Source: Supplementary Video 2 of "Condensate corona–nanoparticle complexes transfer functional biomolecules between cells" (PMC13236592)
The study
The authures give cultured human cells magnetic-cored, silica-shelled nanoparticles (mSiO2) that carry a coating of serum proteins, and follow where the particles go and what happens to their surface coating.

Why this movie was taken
It is one of three live-cell examples using different particles and cell types. Here A549 cells (human lung carcinoma line) had taken up mSiO2 nanoparticles. Per the methods, cells got 800 µg/ml particles for 10 min, were washed, and were stained with CellMask Orange for 20 min before imaging at 37 °C on an Opera Phenix. Green: FITC-labelled nanoparticles. Red: CellMask Orange, described as cell membrane staining. Single panel; a white track line and a yellow-to-white colour bar are overlaid and not explained in the caption. Scale bar 10 (unit not printed, probably µm). The printed clock runs from 0 to 1 min 59 s over 120 frames (1 s per frame), but the methods state about 3 s per frame, so real timing is uncertain.

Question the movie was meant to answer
How do nanoparticles move and where do they go over time, relative to the stained cell, after cells have taken them up?

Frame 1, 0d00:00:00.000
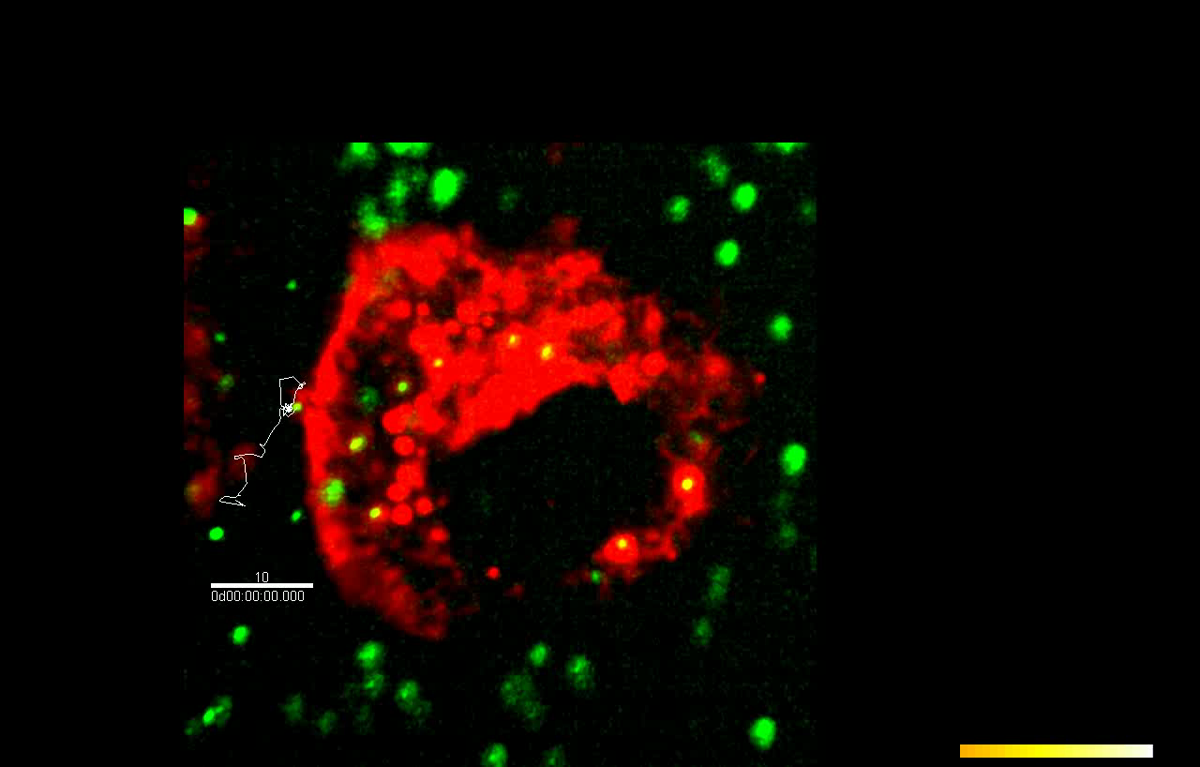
This A549 lung carcinoma cell is being filmed as it handles silica-shelled, magnetic-cored particles wearing a serum-protein coat. Epithelial-derived cells like this generally engulf such particles by wrapping plasma membrane around them, then pass the resulting vesicles along the cytoskeleton from early endosomes toward lysosomes near the nucleus. FITC reports the particles; CellMask Orange inserts into the plasma membrane and enters with it as it is internalised, so it can outline endocytic compartments too. The movie asks how particles move relative to these membranes.

The cell already contains much internalised dye: round, stained compartments, many about 2 µm across if the bar is in µm, crowd a crescent around a large unstained area, probably the nucleus. On the far side of that area from the crescent, two stained compartments each hold a particle spot, the strongest sign of particles enclosed by membrane. Spots over the dense crescent are less certain, because its dye signal is saturated. Other particles lie in weakly stained cytoplasm between the cell edge and the vesicles, where their membrane is unresolved. Many more remain outside, some blurred and probably clustered or out of focus. One sits against the cell edge beside the drawn track, which may mark its path, but a single frame shows no motion or direction.

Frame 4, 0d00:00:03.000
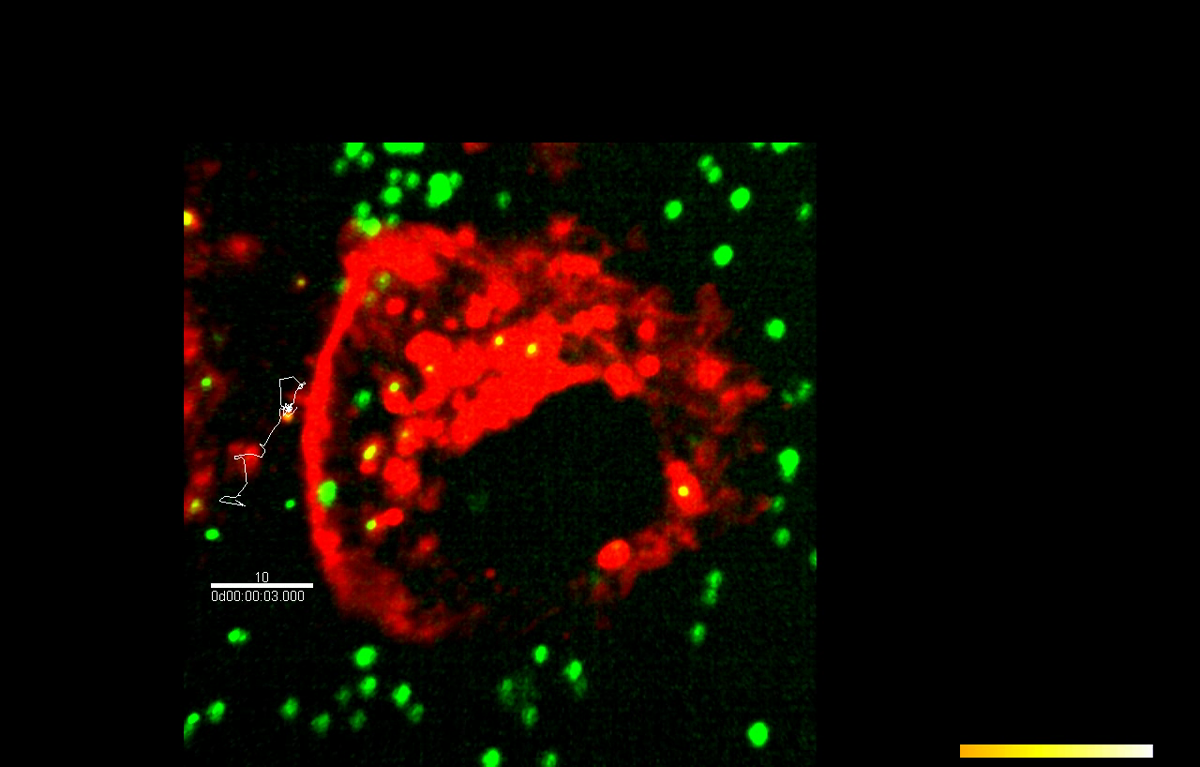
Inside the cell, the endocytic system is actively rearranging: individual particles move relative to one another, while those outside shift together by only about half a micrometre, which is drift. One particle near the curved cell edge moves inward roughly 1.5–2 µm and now abuts a stained compartment, while two over the dense crescent shift the opposite way. This mixed traffic suits vesicles jostled or pulled along microtubules by opposing motors, but motors are unseen here, and most of the inward move coincides with a change of focus.

That refocusing also resolves some blurred outside patches into separate particles. Of the two compartments beyond the nucleus, one keeps its particle; the other's fades from view, so it probably left the focal plane, and enclosure there is now less certain.

The spot beside the track now overlaps CellMask signal, as does another farther along the edge. I placed it outside, but it may be membrane-bound, perhaps in a thin extension or the neighbouring cell.

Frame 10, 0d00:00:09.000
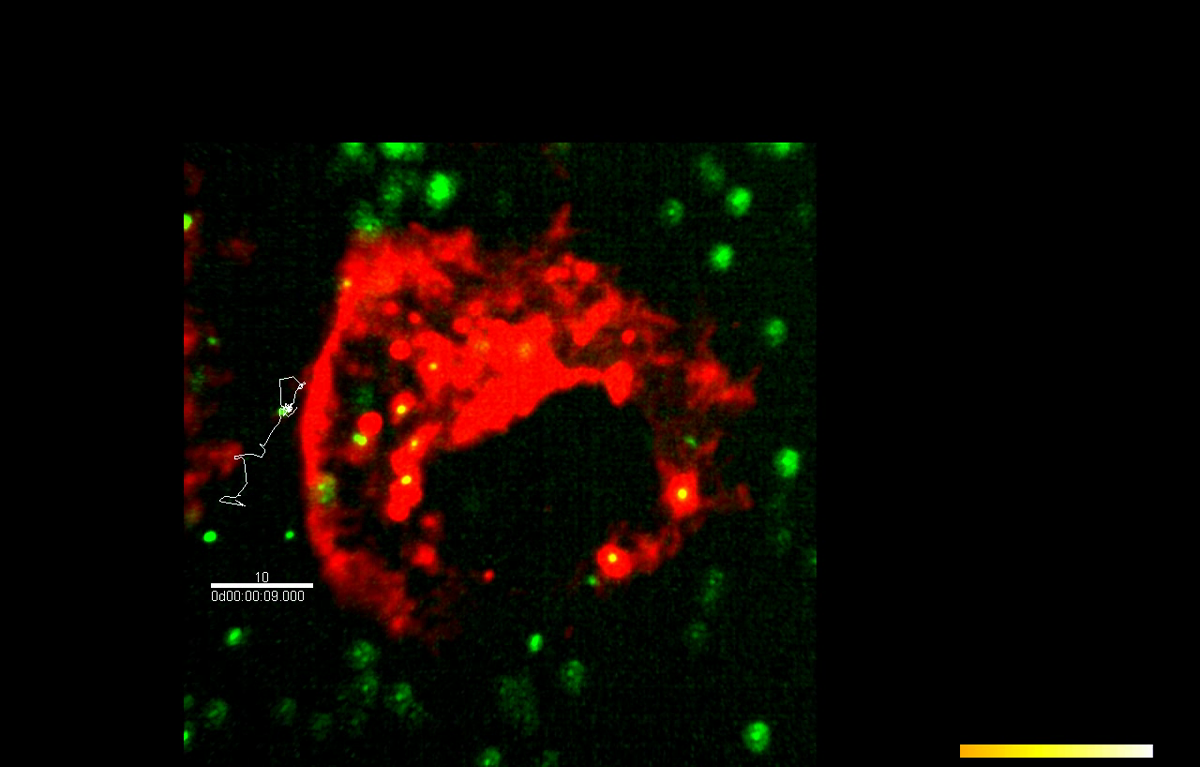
The cell is hauling a particle-loaded compartment toward the nucleus. The compartment nearest the lower cell edge, with its particle at the outer end, swings inward and joins the column of stained compartments beside the nucleus, then creeps up along it. Particle and dye travel together about 5 µm, fastest early on, which argues for a shared vesicle. That is roughly 0.9 µm/s by the printed clock or 0.3 µm/s at 3 s per frame; either fits microtubule transport, probably dynein-driven. Docking is clear, but membrane fusion is not resolved.

Traffic also runs outward: a round compartment without a visible particle parts from a particle-bearing neighbour and moves 2–3 µm to abut a particle pair nearer the cell edge. Whether this was fission or two touching vesicles separating is unclear.

The particle beyond the nucleus reappears inside its compartment as focus shifts, strengthening the case for enclosure; the dimming over the crescent has the same cause, so is not particle loss.

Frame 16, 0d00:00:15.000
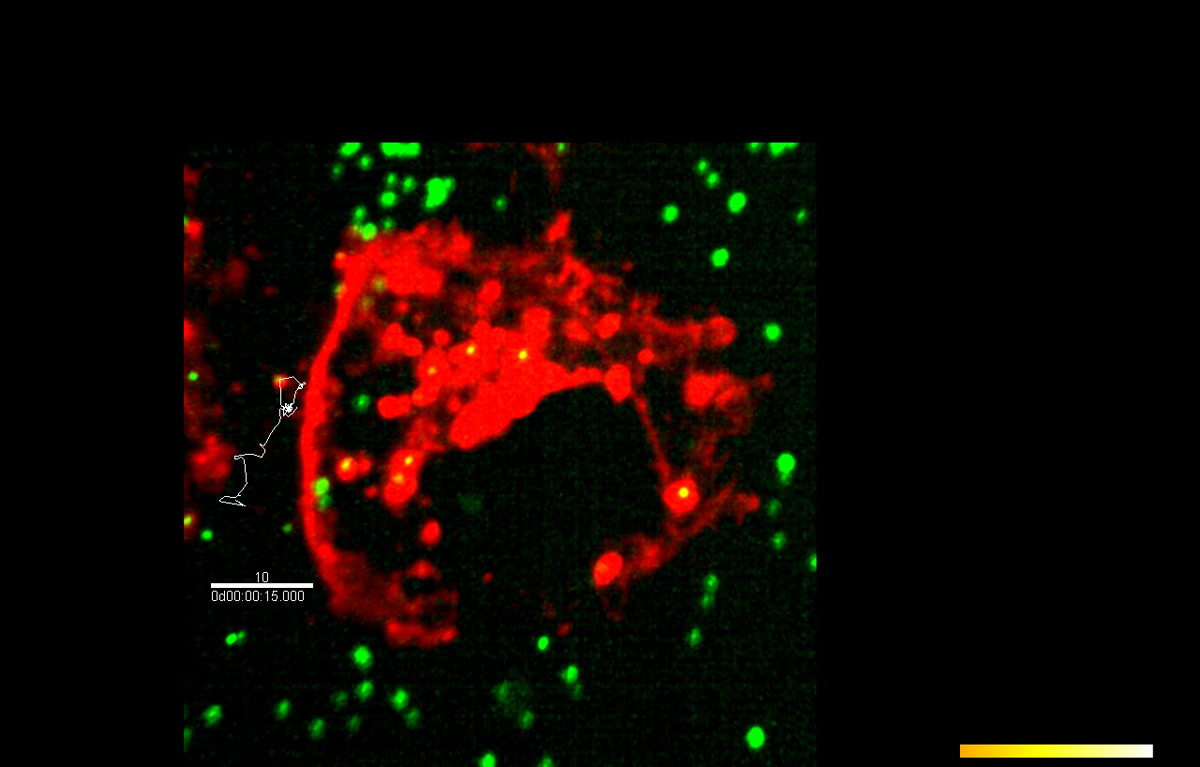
The cell's vesicle traffic is proving reversible and stop-and-go. The compartment that had moved out to the particle pair returns about 2–3 µm and again abuts its particle-bearing neighbour, so their earlier parting was temporary contact loss or at least not a lasting separation. The neighbour's particle then fades, probably by leaving focus. The pair itself moves 2–3 µm the other way along the cell edge. Its two particles turn about each other while staying with one CellMask-stained body, which suggests that they share a vesicle.

In the column beside the nucleus, two particles draw together from about 3.6 to 2 µm, mostly because the upper one moves away from the crescent. This is clustering of loaded compartments; fusion remains unproven.

The particle at the drawn track stays at the knot, just off the cell edge, then jumps roughly 2–3 µm along the line with dye attached, which supports the line being its path. Little dye surrounds it, so a membrane-bound particle loosely held at the outer surface is as likely as motor-driven cargo in a thin extension. Sharper focus explains the resolved outside particles and probably the lower far-side compartment's lost spot.

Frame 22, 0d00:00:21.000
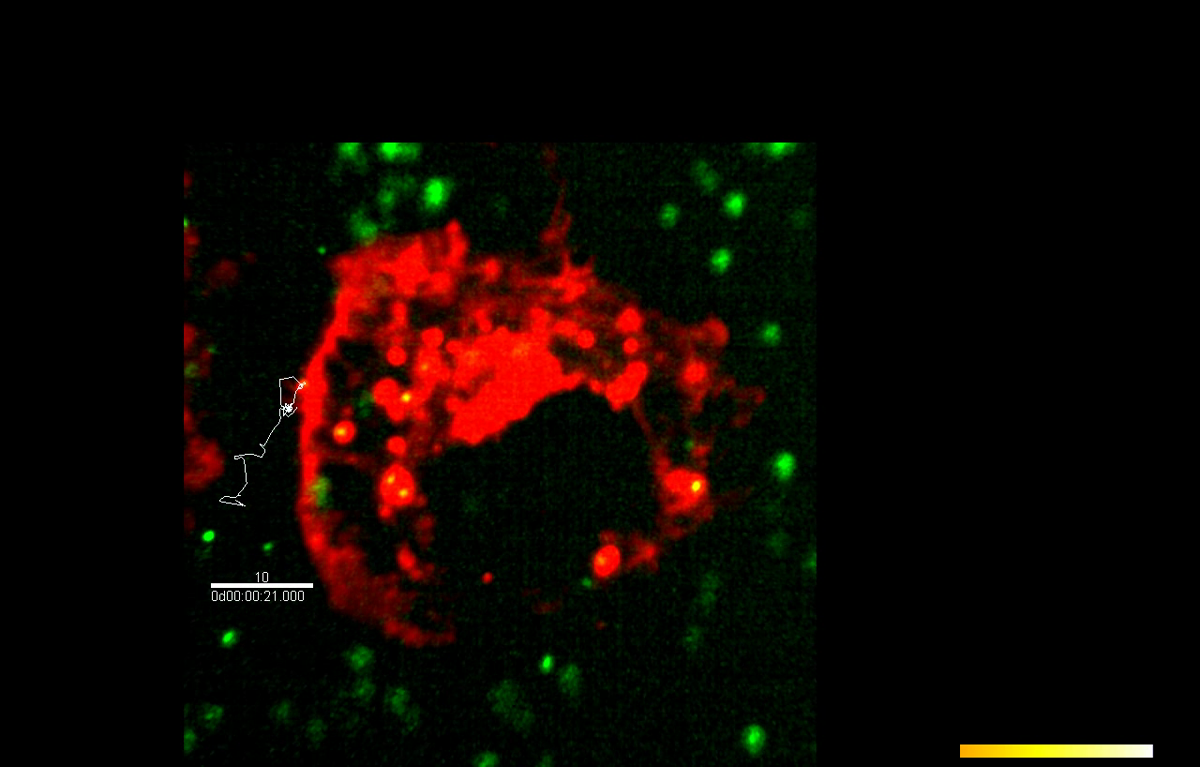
The cell now gives its best evidence so far that loaded compartments fuse. In the column beside the nucleus, an elongated pair becomes one rounded compartment about 3.5 µm across, between 17 and 18 s. Its two particles close to about 1 µm, then separate to nearly 2 µm and turn relative to each other, as expected if they tumble in a shared lumen. Tight overlap or rotation of docked vesicles remains possible, but fusion is now more likely than my earlier notes allowed.

Near the cell edge, the compartment holding the particle pair runs about 7 µm by 19 s, both particles still visible within its dye at 17 s. It passes a dye-free particle that stays put, then backs off about 4 µm and leaves it behind, so the immobile one is probably stuck at the surface or under the cell. About 5 µm of the run falls in one frame interval, if the identity across it is right. That is 5 µm/s by the printed clock but 1.7 µm/s at 3 s per frame; lysosomes elsewhere typically run near 0.6 µm/s and endosomes peak near 4 µm/s (PMC3908945), so the slower clock fits better.

The tracked particle travels about 2 µm to the stained cell edge by 17 s and stays there. Whether it has crossed the plasma membrane is unresolved. Dimming over the crescent accompanies defocus, not evident particle loss.

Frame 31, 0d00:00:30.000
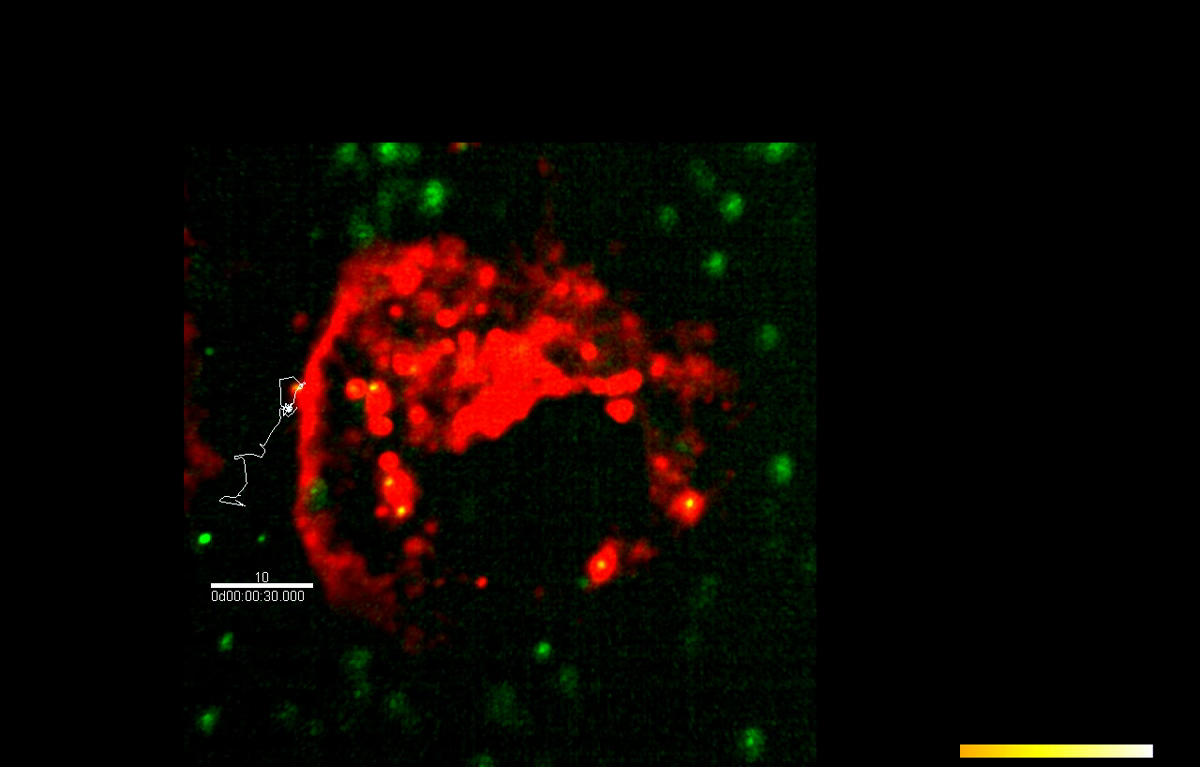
The cell is stretching the compartment I proposed had fused, so that interpretation is now weaker. By 24 s its two particles lie side by side near the lower end; at 27 s they are about 2.7 µm apart in a drawn-out body, and at 30 s about 3.1 µm. Opposing motors could be elongating one shared lumen, or two docked vesicles could be partly separating; no dividing membrane is resolved.

Higher up, a small stained compartment joins a particle-bearing neighbour by 24 s and stays in contact through 30 s. The compartment near the cell edge lingers, then after 28 s probably runs about 4–5 µm to abut the same pair, though its particle is no longer visible and its identity is inferred. Such bursts again suit motor-driven transport and repeated docking.

The lower far-side compartment's particle returns, supporting enclosure. Particles over the crescent brighten and fade with focus. The tracked particle remains at the cell edge, with no clear entry.

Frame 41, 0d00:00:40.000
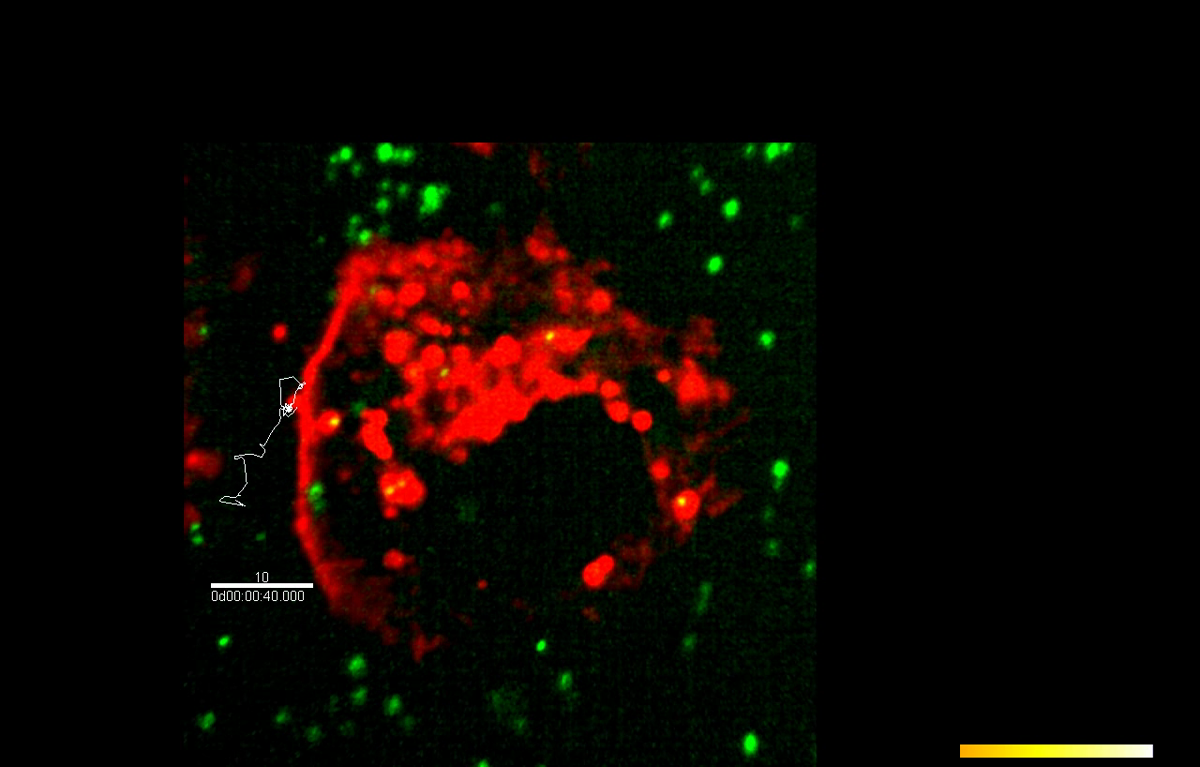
The cell lets the stretched compartment recoil, which favours my fusion reading again. Around 32 s, stained vesicles briefly line up from the upper group through the column as one drawn-out chain with a thin tail. By 35 s the chain breaks and the lower body rounds up; its two particles, about 3 µm apart at 30 s, lie just over 1 µm apart at 40 s. Elongation followed by recoil suits opposing motor pulls on a shared lumen, though tightly docked vesicles could also re-pack.

Near the cell edge, the compartment whose identity I had inferred shows two particles again at 32 and 39 s. That supports its being the pair-bearing compartment, and two particles kept together through long moves favour one shared vesicle. It shifts back and forth, then moves about 1.5 µm after 38 s to abut the edge, so its cargo is not committed to inward delivery. The immobile particle nearby still lies in apparently dye-free cytoplasm.

At the crescent's far tip, a dye-only compartment creeps about 4 µm around the nuclear rim. Returning particles over the crescent reflect sharper focus. The tracked particle slides about 2 µm along the outer face of the cell edge after 36 s, back to the knot, without clear entry.

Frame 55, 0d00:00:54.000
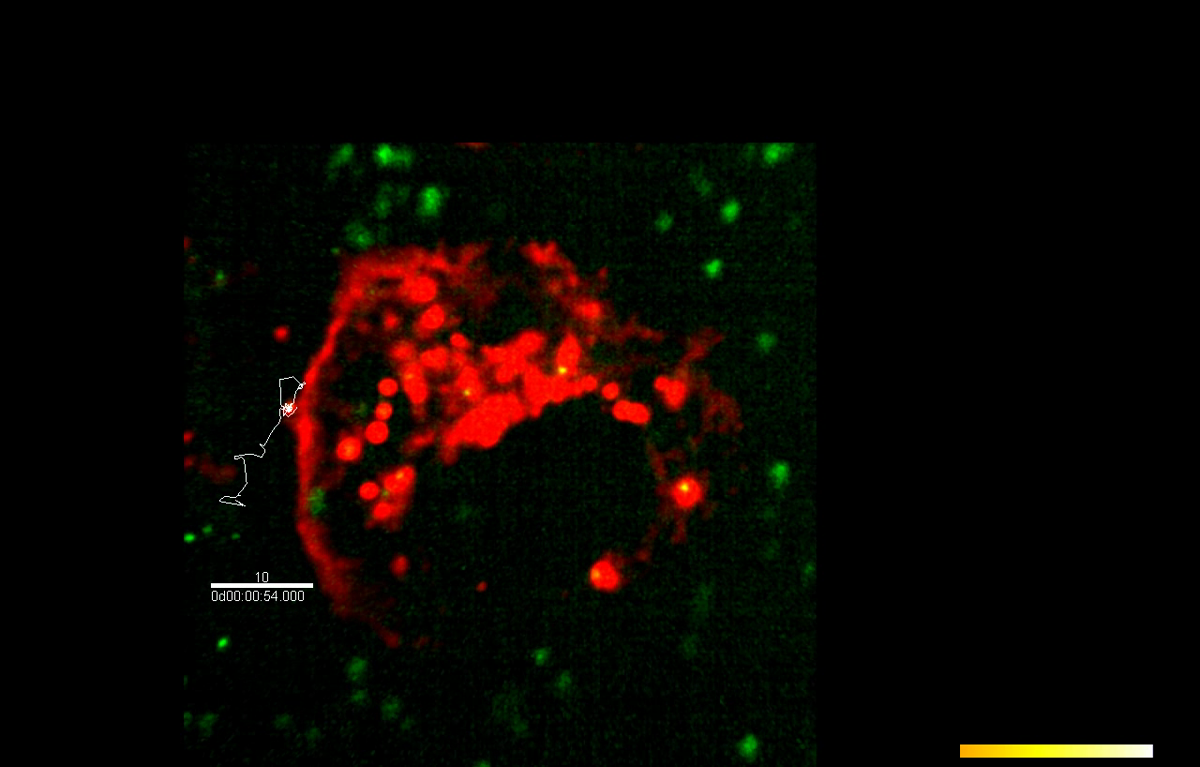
The cell is pulling its vesicle clusters apart and re-forming them, and this weakens my fusion reading again. The two-particle body beside the nucleus stays compact until about 49 s, lengthens by 52 s, and by 54 s shows loosely joined lobes, with a separate dye-only vesicle beside it and one particle between them. Fission of a shared compartment is possible, but so are docked vesicles separating or one entering focus. Just above, the elongated group resolves into a string of round vesicles.

Two particles move about 3–3.5 µm toward the dense perinuclear crescent, one gradually and the other mostly after 49 s. The first travels with a pear-shaped stained body, strengthening the case for enclosure and inward, probably dynein-driven, transport. The edge compartment also moves inward about 3 µm; its particle then dims as focus shifts.

Beyond the nucleus, the lower doublet separates, then rejoins as one rounded, particle-bearing body: possible fusion, or overlap. The tracked particle stays at the edge.

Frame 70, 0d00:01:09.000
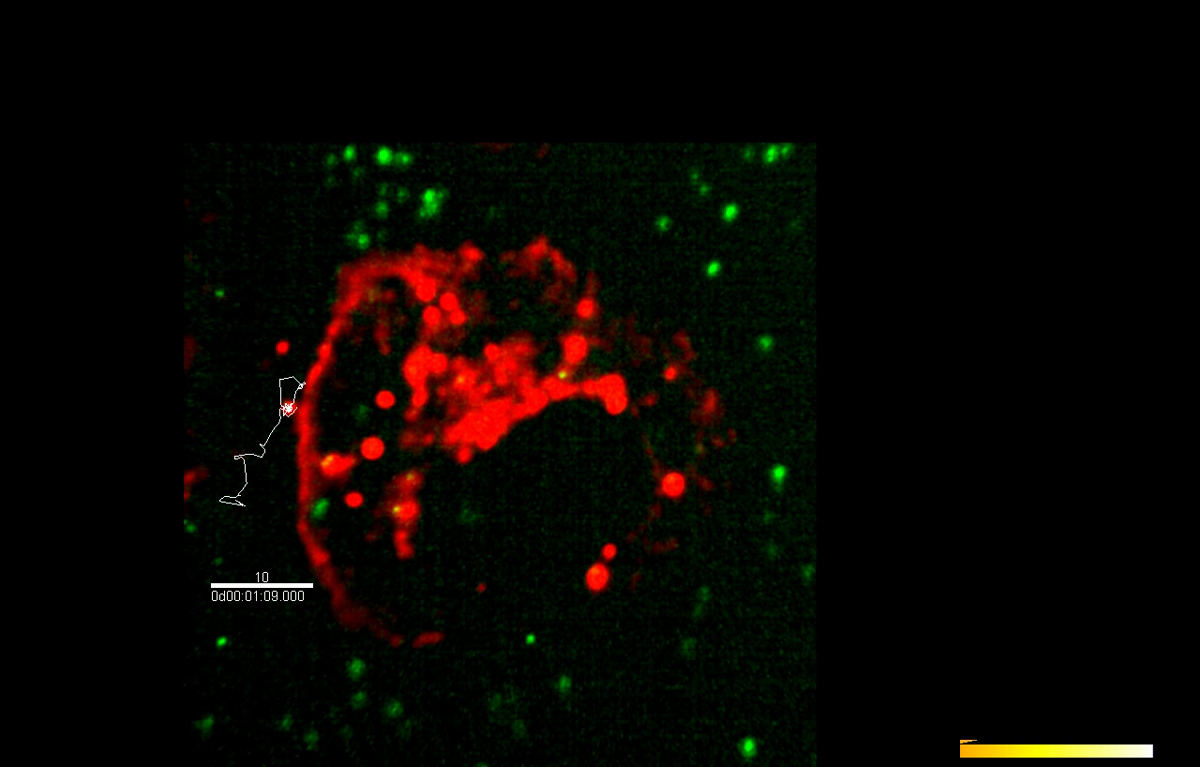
The cell is gathering dye-only vesicles into its perinuclear cluster while particle-bearing compartments near the edge continue to shuttle. Beyond the crescent's tip, vesicles line up along the nuclear rim by about 62 s, then a stained body closes roughly 4–5 µm and packs against the tip by 69 s. That suits dynein-driven convergence, though the saturated dye hides any fusion.

Near the edge, the pair-bearing compartment draws out with dye-only neighbours into one elongated body at 58–61 s, parts from a rounded vesicle at 62–63 s, joins it again and is free by 69 s. Such repeated contact suits docking or brief fusion more than lasting merger. Its two particles reappear and it moves outward about 2 µm, another reversal.

Beyond the nucleus, the rounded lower compartment lengthens, becomes two-lobed by 64 s and releases a small vesicle by 69 s, the particle staying with the larger part. This weakens the fusion I suggested there, though fission is also possible. Beside the nucleus, the two-particle body regains a compact shape around 62 s, then stretches until its particles lie about 3.4 µm apart, leaving fusion unresolved. The tracked particle stays against the outer edge, with no clear entry.

